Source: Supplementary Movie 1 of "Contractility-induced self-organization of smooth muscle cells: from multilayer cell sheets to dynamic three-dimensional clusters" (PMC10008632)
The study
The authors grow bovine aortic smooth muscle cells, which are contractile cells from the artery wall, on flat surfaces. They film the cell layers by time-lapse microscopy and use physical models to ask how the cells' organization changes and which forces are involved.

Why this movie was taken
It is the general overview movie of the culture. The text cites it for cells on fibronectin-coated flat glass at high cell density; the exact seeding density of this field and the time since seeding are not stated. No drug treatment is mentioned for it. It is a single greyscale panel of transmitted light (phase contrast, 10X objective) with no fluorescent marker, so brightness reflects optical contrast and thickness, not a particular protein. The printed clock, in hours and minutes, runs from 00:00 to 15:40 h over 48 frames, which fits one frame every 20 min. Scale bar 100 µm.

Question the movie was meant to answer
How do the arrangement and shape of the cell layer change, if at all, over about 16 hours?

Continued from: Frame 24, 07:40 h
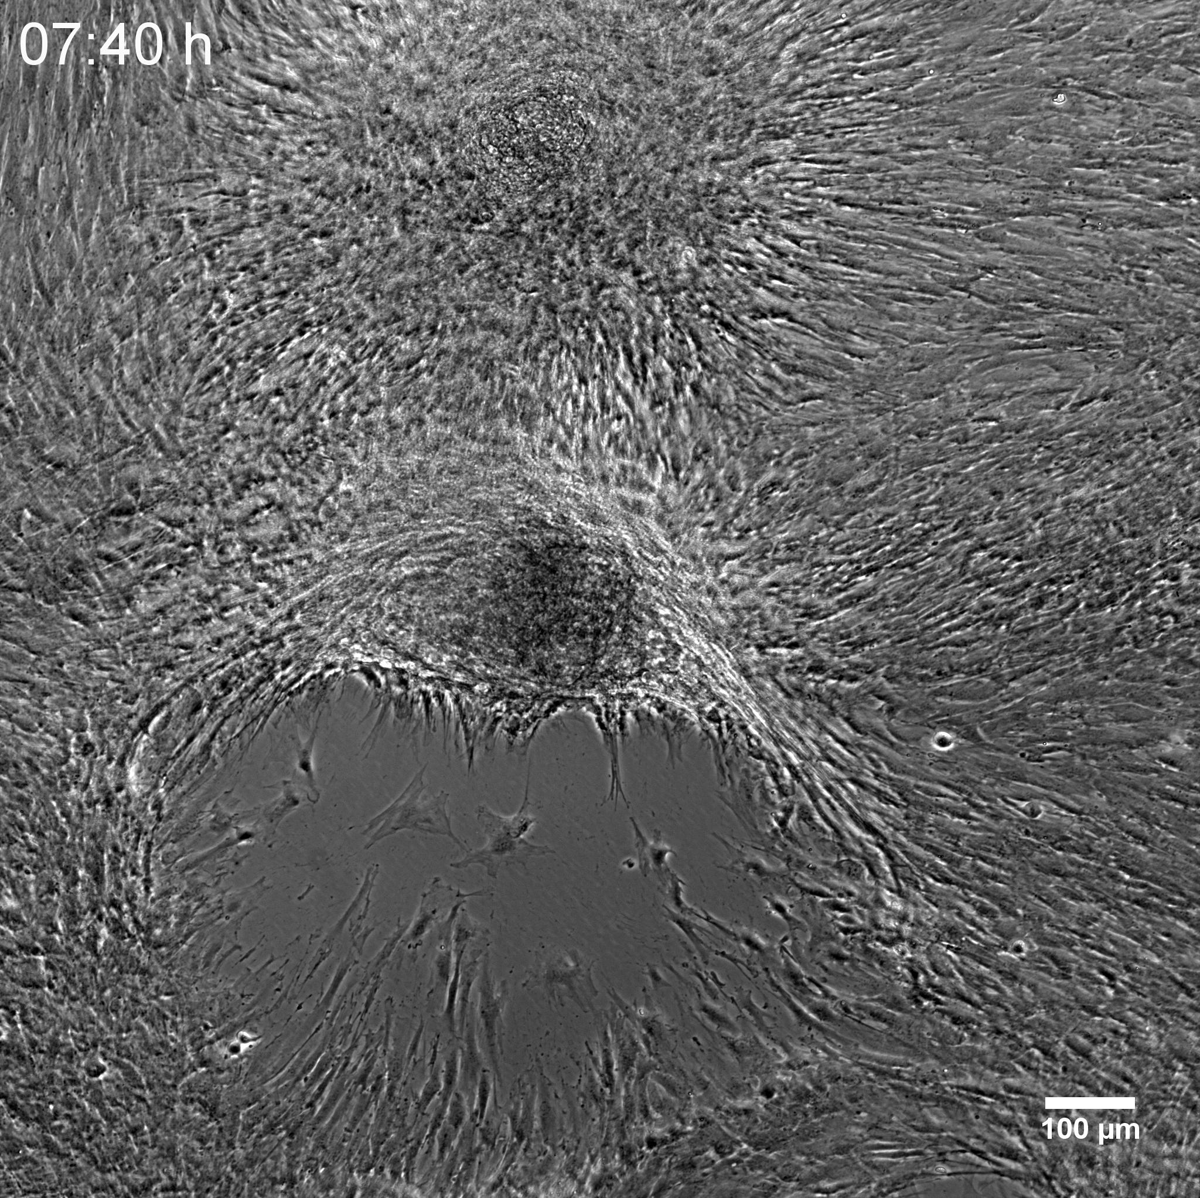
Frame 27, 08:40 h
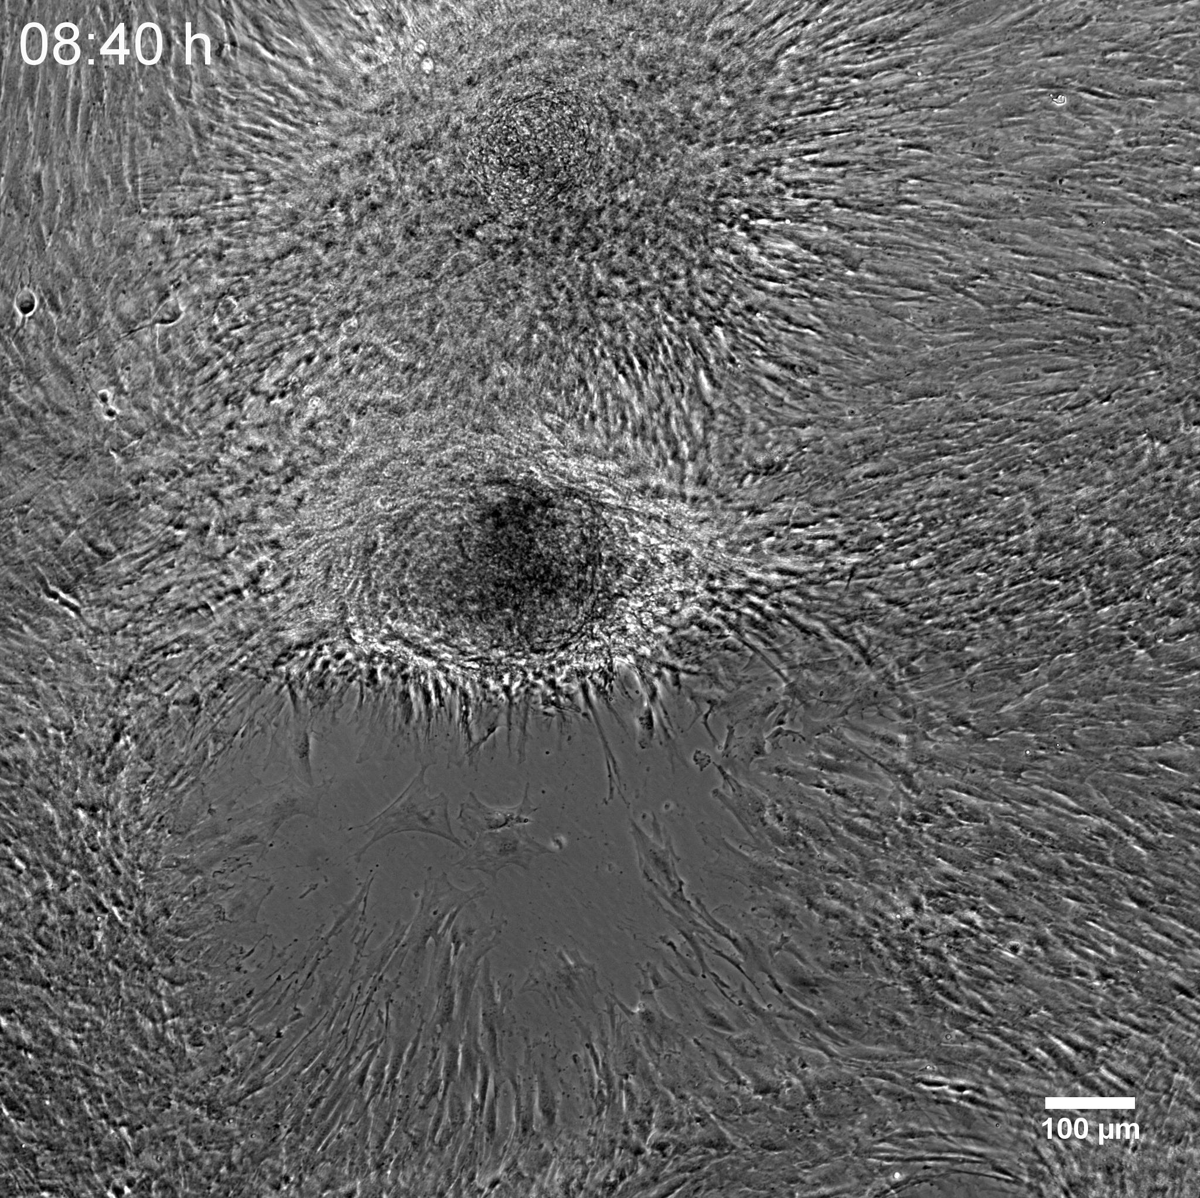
The failure spreads to the mound's remaining lower anchors. The thick bundle of cells along its lower-right flank holds until 08:00, then lets go by 08:20 and draws into the core. Curled cells left in its track flatten onto the glass by 08:40. The tear had probably shifted load onto this flank, whose fast recoil again points to stored tension. On the left, the arched bundle loosens more gradually. With those restraints weakened, the core rounds into a compact, darker ellipse and shifts roughly 50 µm farther toward the upper mound, which suggests contraction and thickening.

The torn rim has otherwise nearly stopped retreating. Its cells form a denser fringe pointing into the gap, probably starting to spread, although some could be strands left by recoil. Stranded cells flatten, so the exposed surface still supports adhesion. In the lower-right layer, a rounded cell becomes a pair by 08:20 and lengthens by 08:40, so division continues.

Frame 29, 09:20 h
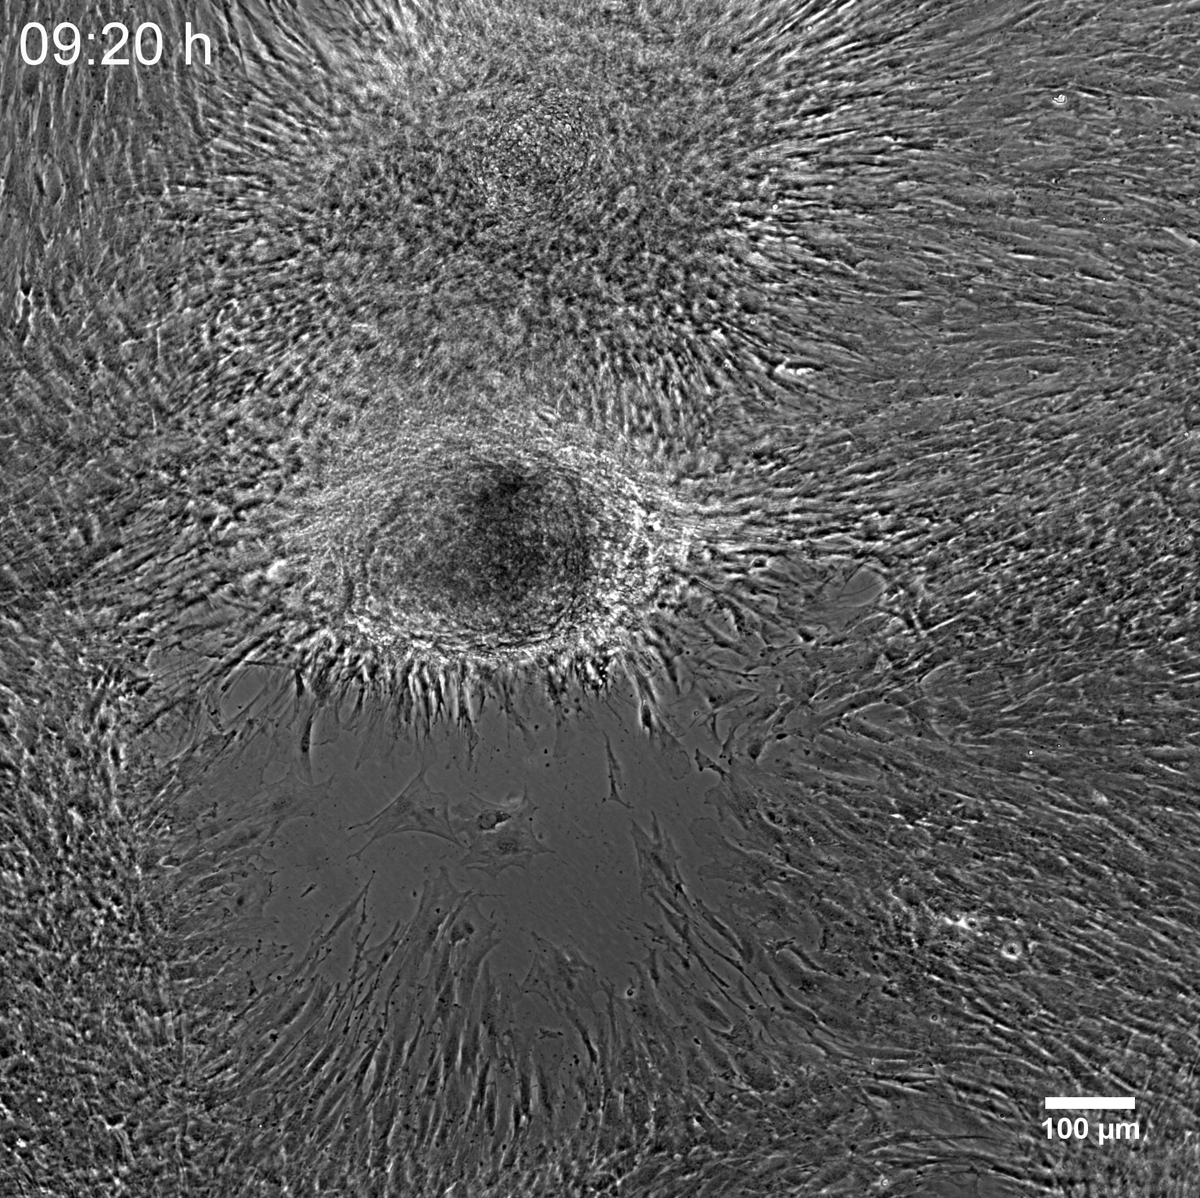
The lower mound keeps peeling free, now sideways: the tear has passed from its front to both flanks. On the right, the corner of the mound is drawn into a taut point by 09:00, then pulls in by roughly 60 µm by 09:20. It leaves a thin zone where spread cells border a small oval clearing. On the left, the arched bundle thins and separates into strands with clearings between them. Each lost anchor probably shifts load to the next, so detachment advances around the perimeter in steps, with stored contractile tension probably driving recoil.

The core itself creeps only about 20 µm toward the upper mound, which stays put, so most of the stored tension on the freed front has probably been spent. Its darkness does not increase, giving no clear sign of further thickening.

The gap begins to narrow slightly: the stranded cells in its middle hold position, but flat cells along its far edge extend roughly 30 µm inward and the open area falls by about 7%, probably by spreading and crawling onto the exposed glass. In the lower-right layer a cell is round at 09:00 and by 09:20 looks like two small bodies side by side, probably a division.

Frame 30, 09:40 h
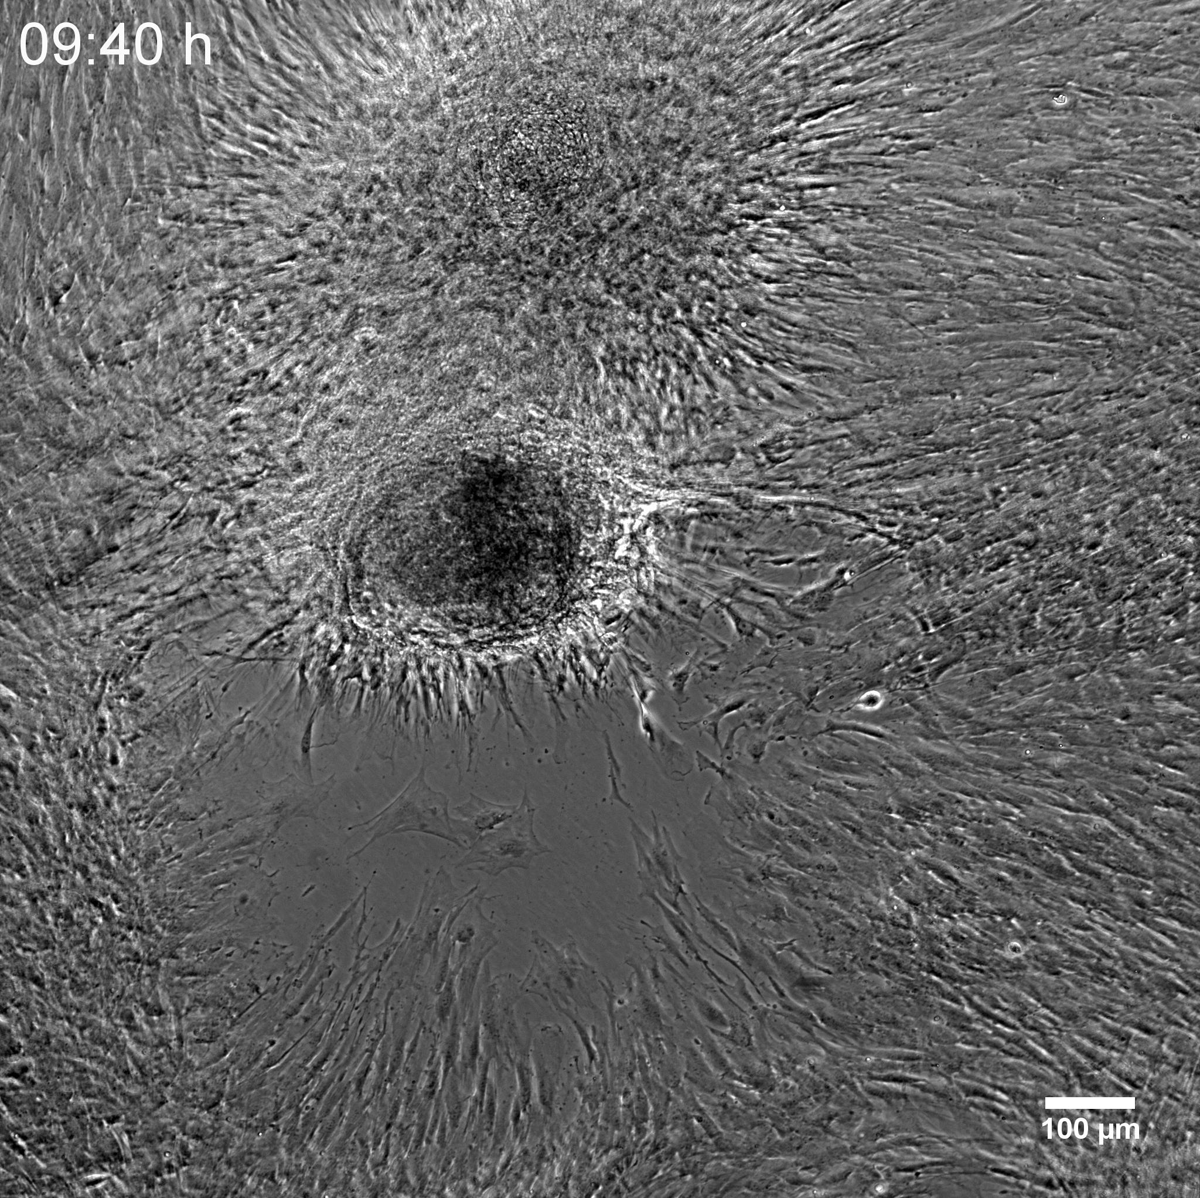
The mound's right flank gives way further, and its remaining pull is gathered into a single cable. The broad fan of cells that joined this side to the neighbouring stream at 09:20 is now a narrow, bright, nearly straight strand about 300 µm long, with thinly spread cells and clearings beneath it. Adhesions under the fan probably released while cell-cell and matrix links held, bundling the survivors along the line of tension. The flank recoils about 35 µm toward the core, so the cable probably now carries load once shared by many anchors.

The core looks darker and more compact. Some of this could be contraction, but the upper mound's centre also changes contrast without moving, so focus may contribute.

At the lower-right rim, one fringe cell becomes bright and kinked, probably losing part of its grip. A cell in the right-hand layer rounds up, either entering mitosis or detaching. The gap's stranded cells remain spread, and its open area does not shrink measurably in these 20 min.

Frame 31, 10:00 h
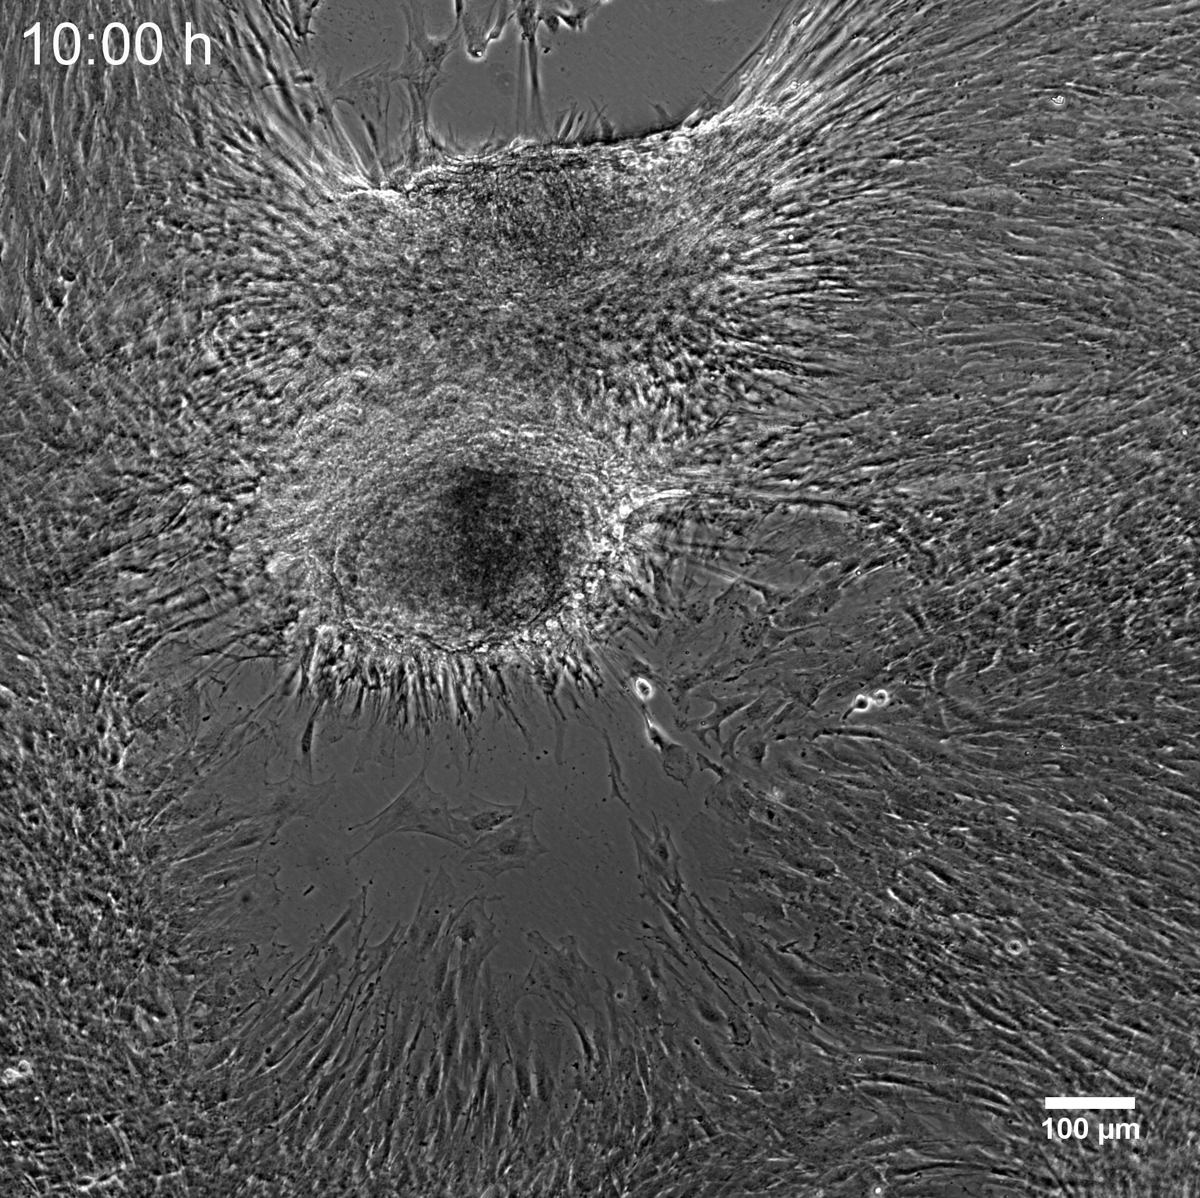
The upper mound now fails too, on the side facing away from its partner. Its outer arms looked intact at 09:40. By 10:00 a gap enters from beyond the field, and the torn rim lies roughly 150-200 µm inside it. The core moves about 60 µm toward the lower mound, which barely shifts. Such rapid recoil again fits release of stored tension. Both mounds have now torn on their outer sides while the bridge holds, so they probably pulled against each other, balanced by outer anchorage. The first rupture may have overloaded this side, but an independent failure, or one begun out of view, is possible.

The new rim hangs between corners still held by flank cells, while thin strands and curled cells remain in the gap. On the lower mound's right, the cable is fainter and no longer continuous, probably slackened or partly broken. The kinked fringe cell rounds up, consistent with losing grip. The rounded cell in the right-hand layer is now a pair, so it was dividing, not detaching.

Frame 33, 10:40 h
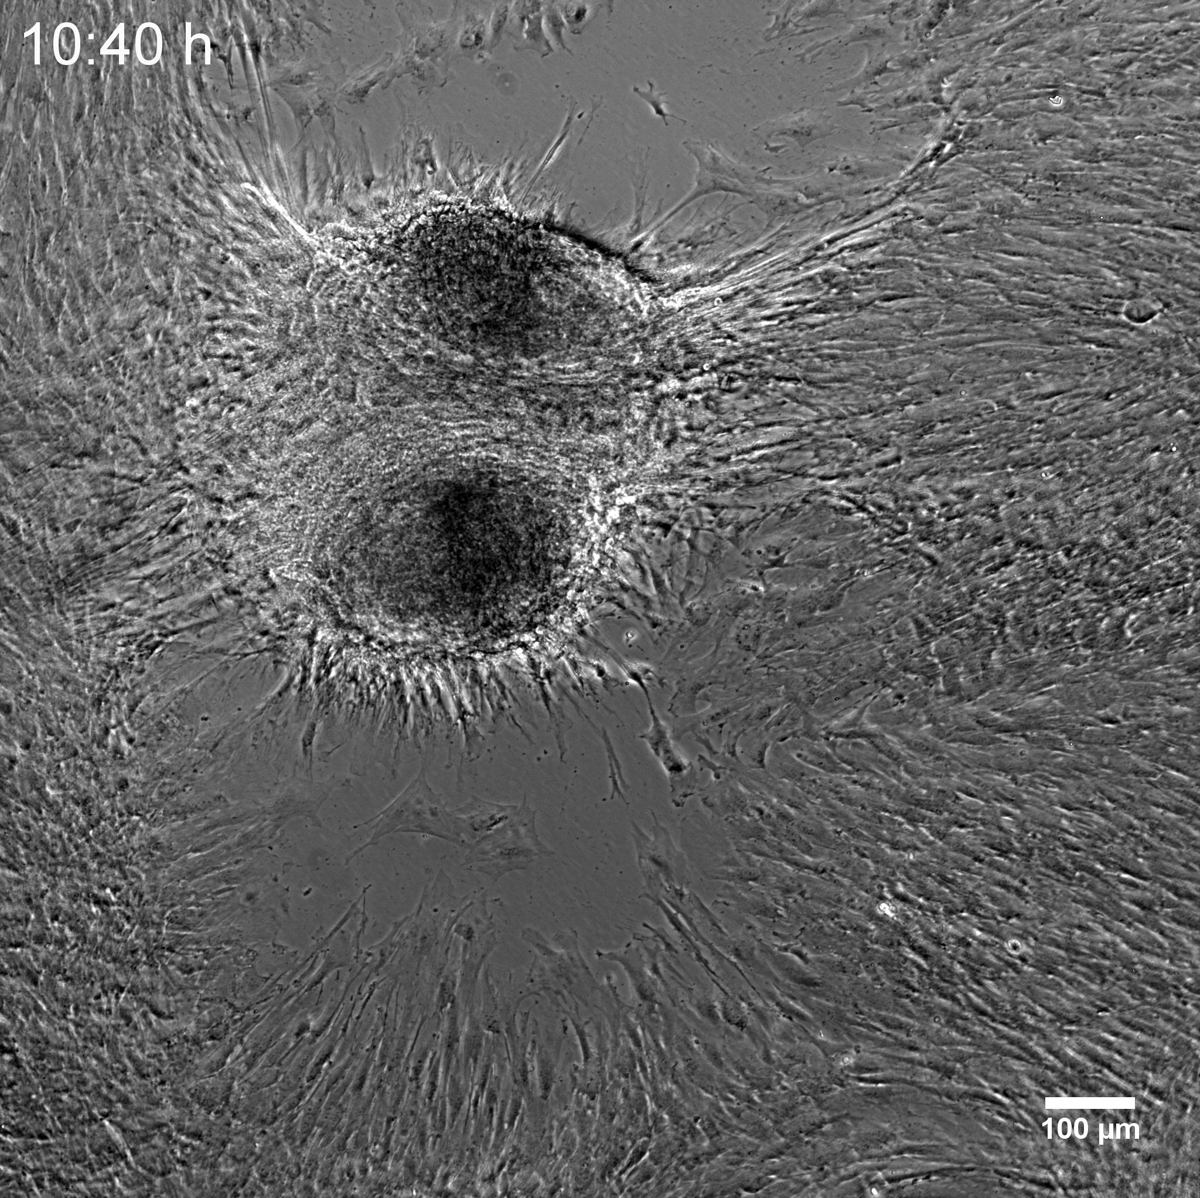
The upper mound's failure spreads around its perimeter, repeating the lower mound's sequence. Most recoil comes by 10:20: its right corner retreats almost 200 µm and the core about 80 µm. Only the corner then moves much further, about 60 µm, suggesting that stored tension is released quickly and then decays. The freed corner tapers into a narrow band to a distant anchor, probably concentrating load there, while thinly spread cells remain on the exposed surface. The core becomes darker and compact, fitting contraction and thickening, and short cells fringe part of its rim.

The lower mound holds, so the cores approach to roughly 300-320 µm apart. Between them, radial bridge texture gives way to bands running across the bridge, probably reoriented or folded tissue as it shortens. The lower mound's right cable is almost lost by 10:40.

The daughters in the right-hand layer flatten. The rounded fringe cell is replaced by an elongated attached one by 10:20, so its rounding may have been transient, not detachment.

